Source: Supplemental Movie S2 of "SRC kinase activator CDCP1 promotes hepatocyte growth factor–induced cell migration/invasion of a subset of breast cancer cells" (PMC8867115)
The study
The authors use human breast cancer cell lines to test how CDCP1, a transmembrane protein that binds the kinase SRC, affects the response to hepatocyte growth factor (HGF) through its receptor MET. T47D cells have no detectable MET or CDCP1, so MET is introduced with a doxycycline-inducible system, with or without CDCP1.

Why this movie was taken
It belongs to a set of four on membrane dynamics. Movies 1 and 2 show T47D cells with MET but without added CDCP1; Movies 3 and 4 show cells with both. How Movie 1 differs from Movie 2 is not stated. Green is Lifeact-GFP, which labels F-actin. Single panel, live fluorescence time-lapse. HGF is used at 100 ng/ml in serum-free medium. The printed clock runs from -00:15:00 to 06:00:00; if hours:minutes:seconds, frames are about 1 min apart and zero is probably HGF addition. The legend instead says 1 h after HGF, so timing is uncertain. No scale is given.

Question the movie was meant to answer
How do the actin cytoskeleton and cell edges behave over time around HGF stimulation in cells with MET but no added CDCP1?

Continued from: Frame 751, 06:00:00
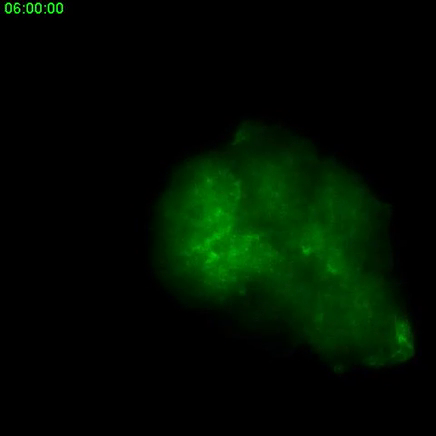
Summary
HGF-bound MET is known, in other cells, to activate PI3K and Rac, and through them Arp2/3, which builds branched actin for ruffles and lamellipodia. E-cadherin junctions and cortical tension oppose dispersal. Neither signalling nor junctions are labelled here; Lifeact reports only F-actin.

Before clock zero, the island held internal actin patches and quiet margins. From about 5 minutes, three cells built sharp folds, with fine streaks at the left border; the folds fused into dense masses by 9 minutes. The right-hand cells and most free edges followed at 11–12 minutes, when the island's area began to rise; it reached about 6% above its 5-minute value near 43 minutes and was back by about 80. Dense F-actin was most extensive at 10–12 minutes, then fell back to about its pre-zero level by two hours, perhaps through MET internalisation or feedback. Weaker, local bursts continued to 6 hours, first mainly in the lower cell, then at the lower-right corner. From about 189 minutes that corner advanced in steps, gaining nearly 4% of the island's area, while the lower cell's margin withdrew by about as much. The island never scattered.

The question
Partly answered. Cells with MET but no added CDCP1 assemble F-actin strongly but transiently, first mostly in the interior (00:05 to 00:26), then also at edges (00:11 to 00:50). Edges mostly protrude and retract, with slight, reversible spreading; the exception is the lower-right corner, which keeps its gain.

If zero is HGF addition, the folds at 00:05 fit a MET response. The companion CDCP1-free island (Movie 1) supports this: it too is displaced at zero, forms folds from about 3 minutes, and spreads transiently near 15 minutes. No unstimulated control is included, so attribution is probable, not certain. Six hours may also be short for judging scattering, which was scored in kidney colonies after 12 hours of HGF (PMC9140127).

In the two islands with CDCP1 (Movies 3 and 4), ruffles appear within about 1 minute of zero and dense F-actin lasts longer: between 2 h and 2 h 40 min it covers about 4% and 6% of the island, against 1% here and 3% in Movie 1. That fits CDCP1 prolonging the response, but two islands per condition, unequal brightness and a stage move before zero in Movies 3 and 4 limit the comparison.

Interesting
Neighbouring cells respond at different times: three ruffle by 6 minutes, the right-hand pair near 11–12. MET level or ligand access may set the delay. The lag is fairly clear, although focus contributes; its cause is a guess. Tagged MET or a live ERK reporter in the same cells would test it.

In three cells, dense interior actin declines as edge ruffles form (29–45 minutes), suggesting competition for limited actin or Arp2/3. I am moderately to weakly confident, because sites overlap, the order sometimes reverses, and masses at one shared border cannot be assigned to a single cell. Volumetric imaging with a Rac sensor, plus local Rac photoactivation, would test whether one site depletes another.

The lower-right corner ruffles almost continuously from about 185 minutes and ratchets outward, losing up to a third of its gain and then recovering it, as the adjacent lower margin draws in. Local memory, such as retained Rac activators, with intermittent adhesion could do this, and the two movements may be mechanically linked. The advance and withdrawal are clear; the mechanism is speculative. Paxillin and myosin imaging, a MET inhibitor added late, and cutting the border between the two cells would separate these possibilities.

